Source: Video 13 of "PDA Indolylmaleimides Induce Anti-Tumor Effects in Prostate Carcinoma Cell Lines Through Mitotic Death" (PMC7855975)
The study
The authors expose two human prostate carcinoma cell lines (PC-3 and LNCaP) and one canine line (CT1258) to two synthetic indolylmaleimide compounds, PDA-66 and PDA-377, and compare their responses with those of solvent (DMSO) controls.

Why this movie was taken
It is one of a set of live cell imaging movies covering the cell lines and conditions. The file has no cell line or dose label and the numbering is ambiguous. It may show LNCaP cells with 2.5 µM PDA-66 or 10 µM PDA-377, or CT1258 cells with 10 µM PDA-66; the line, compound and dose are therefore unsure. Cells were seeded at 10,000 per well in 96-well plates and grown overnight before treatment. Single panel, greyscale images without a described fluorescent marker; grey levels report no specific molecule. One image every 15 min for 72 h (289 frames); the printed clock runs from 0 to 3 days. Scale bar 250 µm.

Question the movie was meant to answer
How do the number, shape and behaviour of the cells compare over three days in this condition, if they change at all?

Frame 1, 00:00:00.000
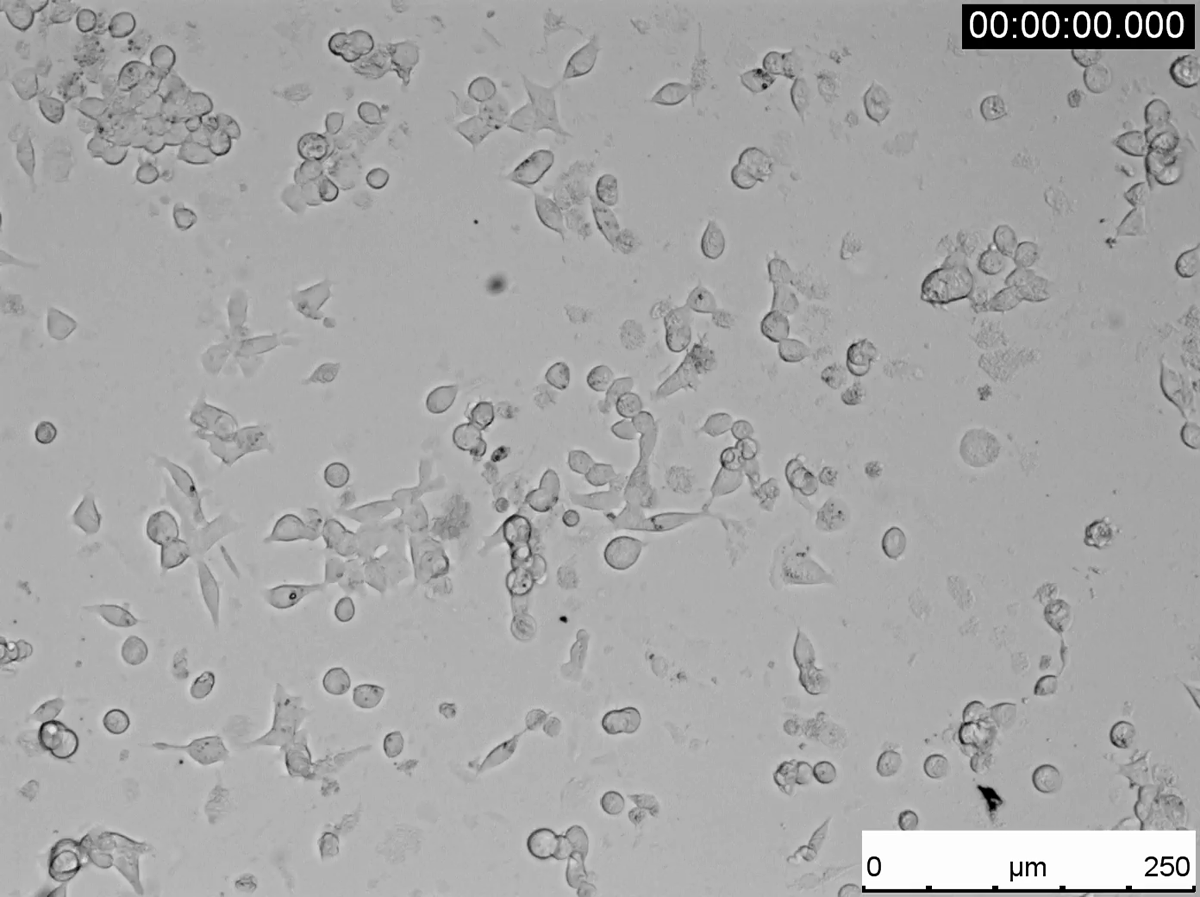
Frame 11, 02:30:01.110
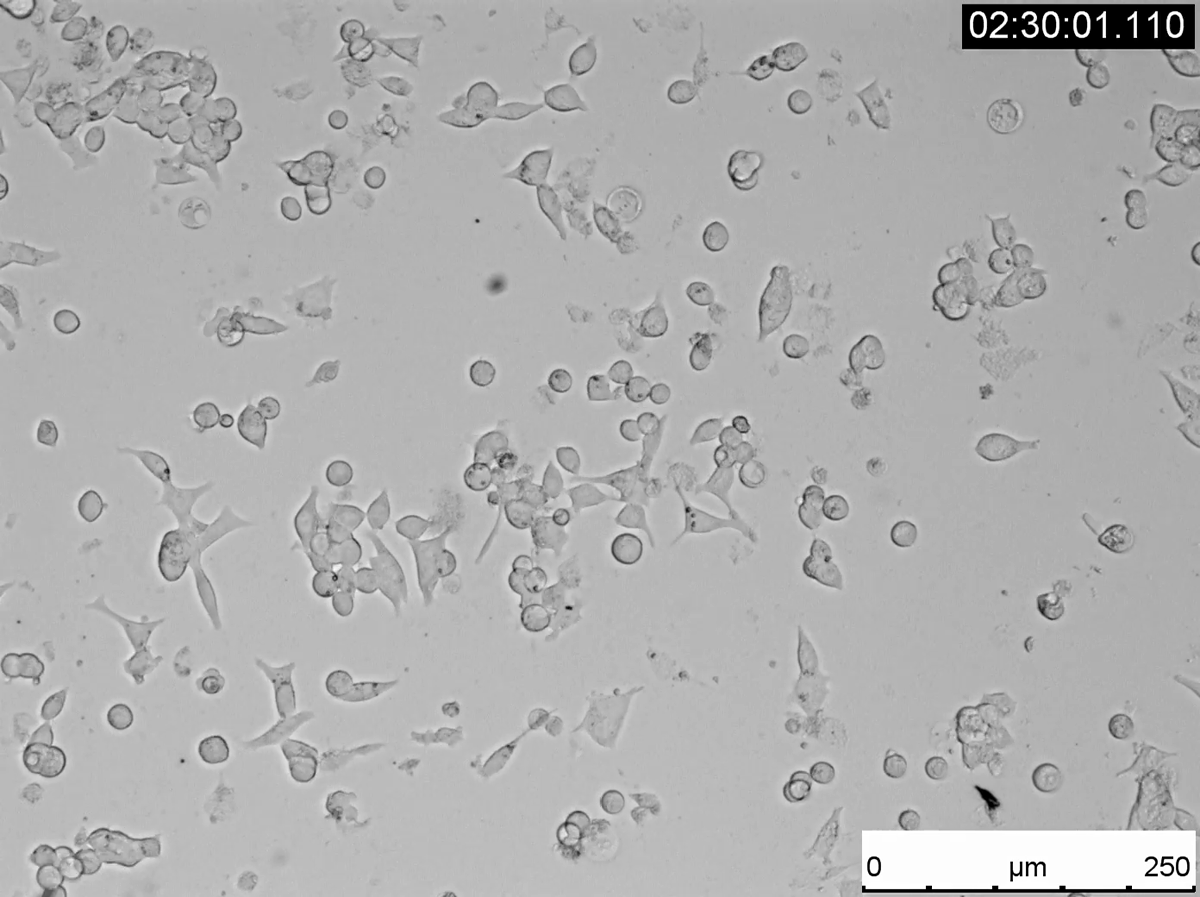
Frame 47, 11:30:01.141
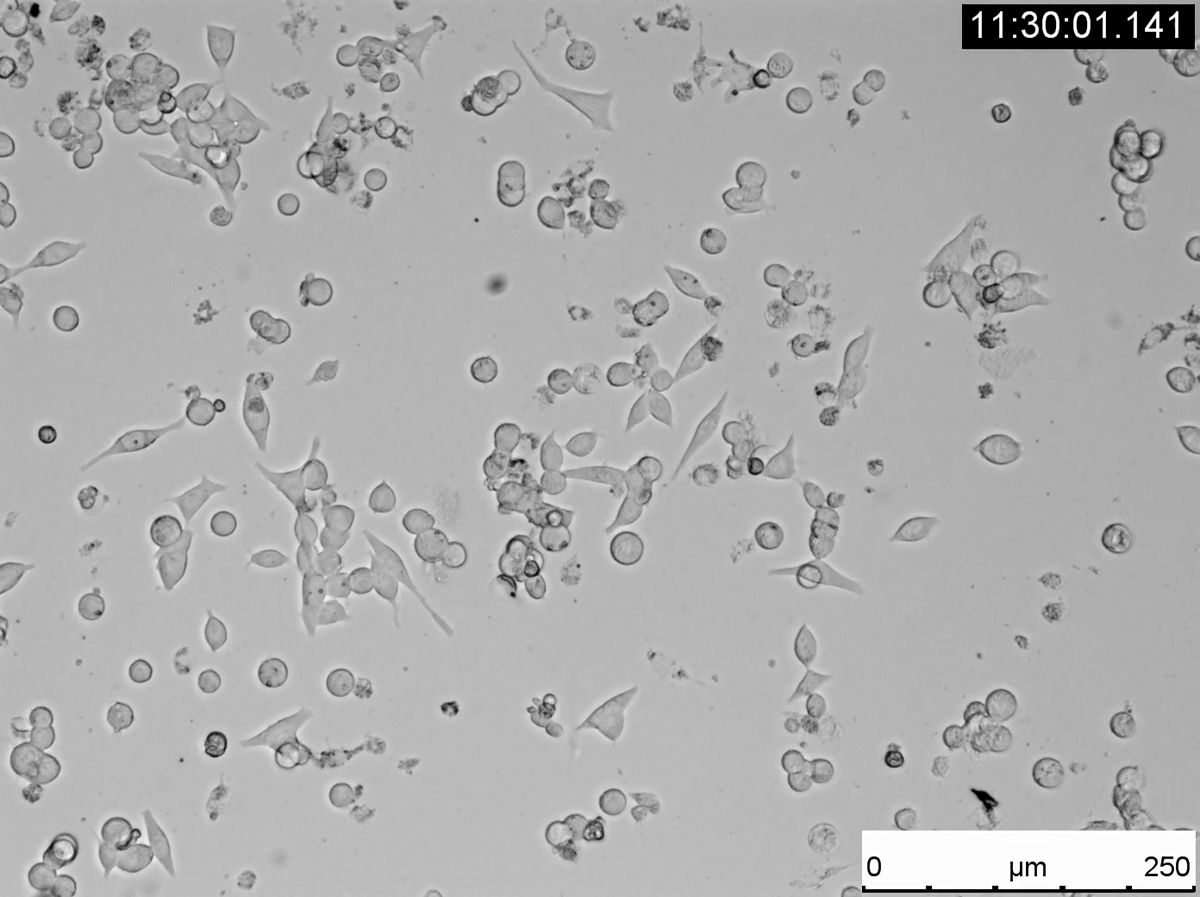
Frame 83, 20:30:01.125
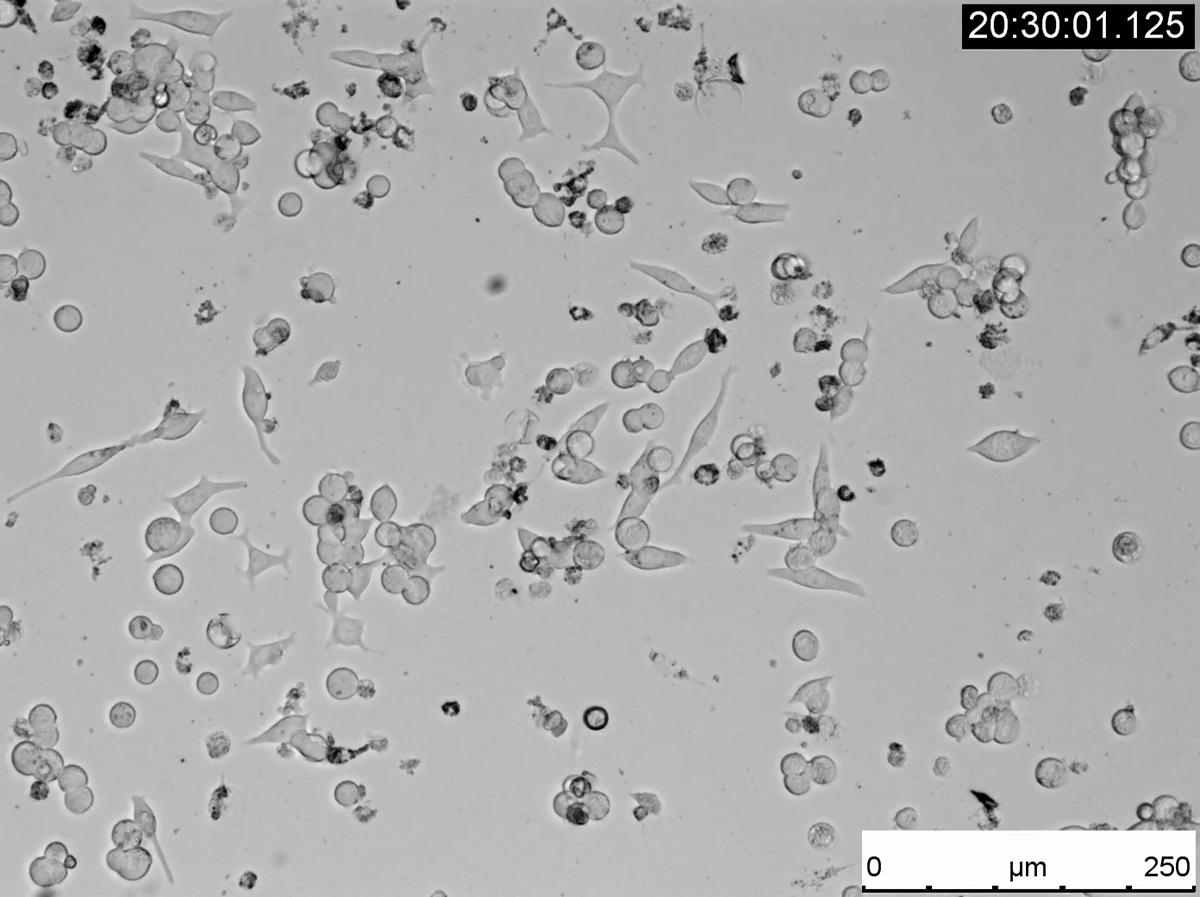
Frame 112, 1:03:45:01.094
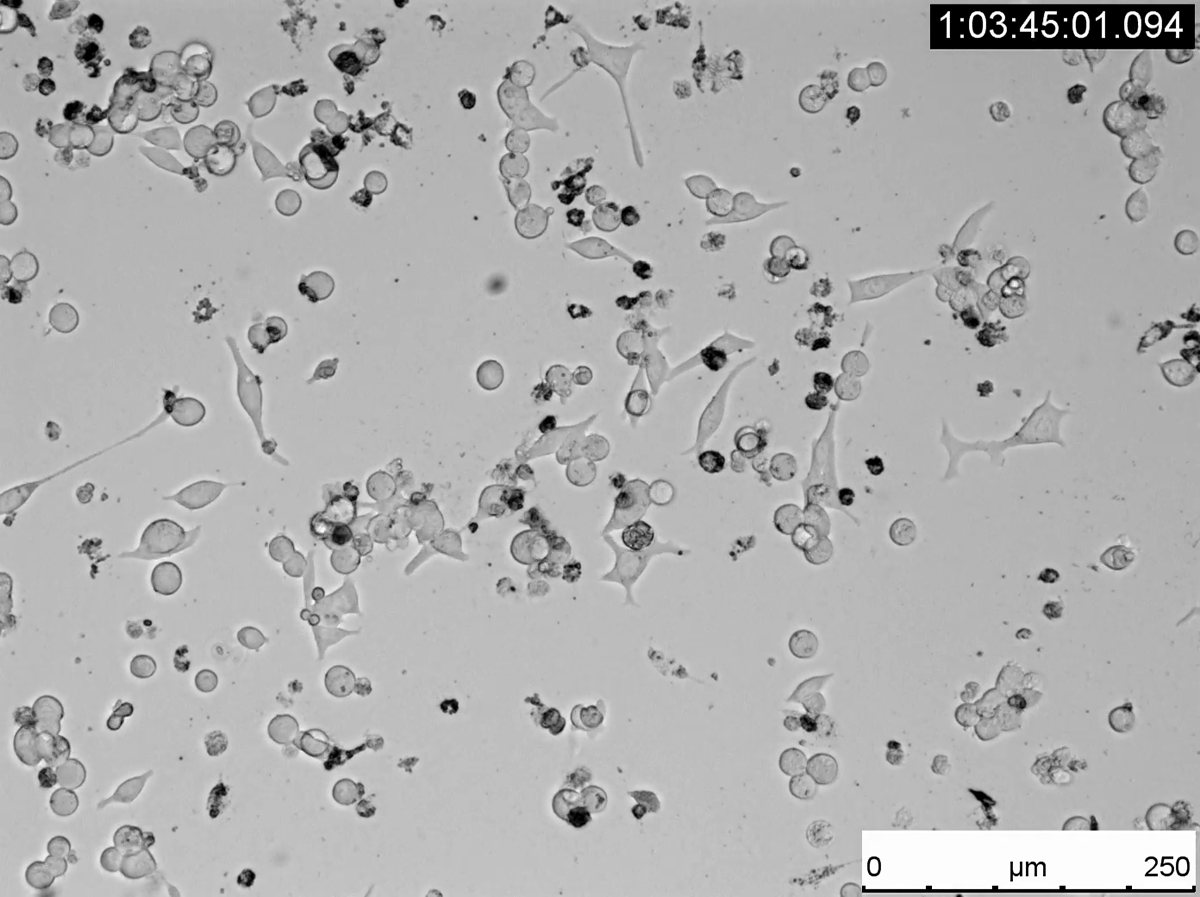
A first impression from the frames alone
Pale debris and motionless remnants blacken slowly in place, so darkness may report uptake of something rather than recent death. Seen: ragged patches that are pale grey at 0-8 h are speckled by about 11-16 h and almost black by 24 h. They hold their position, with no live cell visibly dying on top of them. A small lemon-shaped body keeps nearly the same place and outline and also darkens over tens of hours. A fixed out-of-focus speck and the empty background do not darken in parallel, which argues against an illumination change. Inference: dead material may be taking up an absorbing substance. Arylindolylmaleimides are typically yellow to red, so compound binding or precipitating on corpses is possible; serum protein, medium dye or compaction could act similarly. The notes treat dark area as a death readout. If old debris darkens late, the rise from 0.3% to 3% by 41 h partly reflects staining of cells that died earlier, and its plateau is not a plateau in death.

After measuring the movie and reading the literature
Old dead-cell debris slowly blackens in place
In one drug-set movie, 11 bodies lying still from the first three hours went from pale to a median of about five times less light let through (optical density 0.07 to 0.72) over roughly 40 hours and then stopped, so dark area in this movie does not tell when a cell died; what causes the darkening was not tested.

What the debris is collecting, if anything, could not be tested: there is no colour, no killed-cell control and no label on any movie. What can be seen is this. Pale remains on the dish from the start turn dark where they lie. Eleven bodies recognisable by shape since the first three hours go from a median optical density of 0.07 to 0.72. Of 39 detections selected for ending dark, 31 rise without a large step and 8 include a step that may be new material arriving. The rise is slow for 10 h, fastest at 18-30 h and nearly over by 48 h; plateau values differ widely, so the camera limit does not set the stop, although the selection favours early risers. Background and a fixed speck stay constant. Isolated patches show no cell dying on them in crops every few hours. The lemon-shaped remnant waits about 24 h, then darkens.

Darkness is therefore not a clock of death here. Bodies that settle after 36 h stay near 0.3 as medians (n=34), but the last group is wide, the 28-36 h group is dark (0.76), and a cell dying at about 11 h stays grey beside blackening debris. Kind of corpse may matter as much as time.

Other movies limit the claim. None of five shows clear blackening, but only three give a fair number of bodies: Video 4, probably the same line with solvent, stays flat with seven; Video 9 has eight; Video 15 pales by eye, although it would carry the same compound and dose if my reading of the file order is right. Video 11 may show a weak form. Dark area rises in most treated movies.

I favour uptake or deposition of medium material on permeable debris (65%), with the compound or its product as the source at 40%. Background specks rise until about 40 h, which fits, but similar counts rise elsewhere. Compaction, drug-free medium components and corpse type remain open.

The paper does not mention the effect in the text read, Figures 1 and 2 or the supplement; Figures 3-6 were not opened. Its death data are annexin V/PI and counts, so its conclusions stand. For anyone using dark area in such movies, part of the rise to 40 h (3% of pixels) is late darkening of old debris, a share I did not measure, and the plateau is not proof that death has ended: a pair of cells fragments at about 45-49 h by eye.

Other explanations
(1) Fresh deaths or debris arriving: may explain the 8 of 39 stepped traces and crowded clusters; not the isolated patches inspected; 7% as main cause. (2) Illumination, focus, scaling: excluded for the time course; may inflate absolute OD and comparison between movies. (3) Compaction or chemical change of the corpse itself: could explain the lemon body; fits poorly with a ragged patch of similar outline going from 0.07 to about 1.8; 13%. (4) Serum protein, phenol red or mineral without drug: weakened, not excluded, by Video 4 (7 bodies, carried and overgrown by live cells); 20%. Drug and non-drug medium sources together make up the 65%, with some undecided share. (5) Different kinds of corpse instead of a supply running out: fits the 11 h corpse that stays grey, the 28-36 h group and the wide last group; as likely as depletion.

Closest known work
Nearest opened: PMC5085236 (word search only), same two compounds on canine lymphoma cells with videos; it reports falling cell numbers and more debris. Left as new: old debris that darkens over tens of hours. Not opened, seen as openings: PMC3922486 and PMC8840185 (PDA-66 in leukaemia cells; PDA-66 assay in plasma), PMC9589979 and PMC6353136 (biological surfaces seeding calcium carbonate). Dye uptake by dead cells and precipitation of poorly soluble drugs are established knowledge. Three searches of titles and abstracts found no report of this effect for this drug class; that is a limited search.

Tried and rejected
First multi-movie run returned nothing; rerun at every third frame. The fixed-window traces in Videos 9 and 15 fall towards 0.00-0.01 because bodies move away, so they do not themselves show paling; the paling in Video 15 rests on crops. Dark area also rises in other movies: Video 15 0.15% to 1.6% by 27 h then flat, Video 11 0.02% to 0.73%, Video 9 0% to 0.5-0.6%, Video 1 0.01% to 0.24%, so rising dark area is not special to this movie, only its extent and the in-place course. Background specks rise in Videos 1, 4 and 11 too as free area shrinks, so specks do not prove precipitation. The general automatic set in Video 13 (n=97) is weaker, median 0.08 to 0.55, as it mixes cells and debris. Patch dating found only 1-6 bodies per group in other movies. The share of the dark-area rise that comes from old debris was not measured.

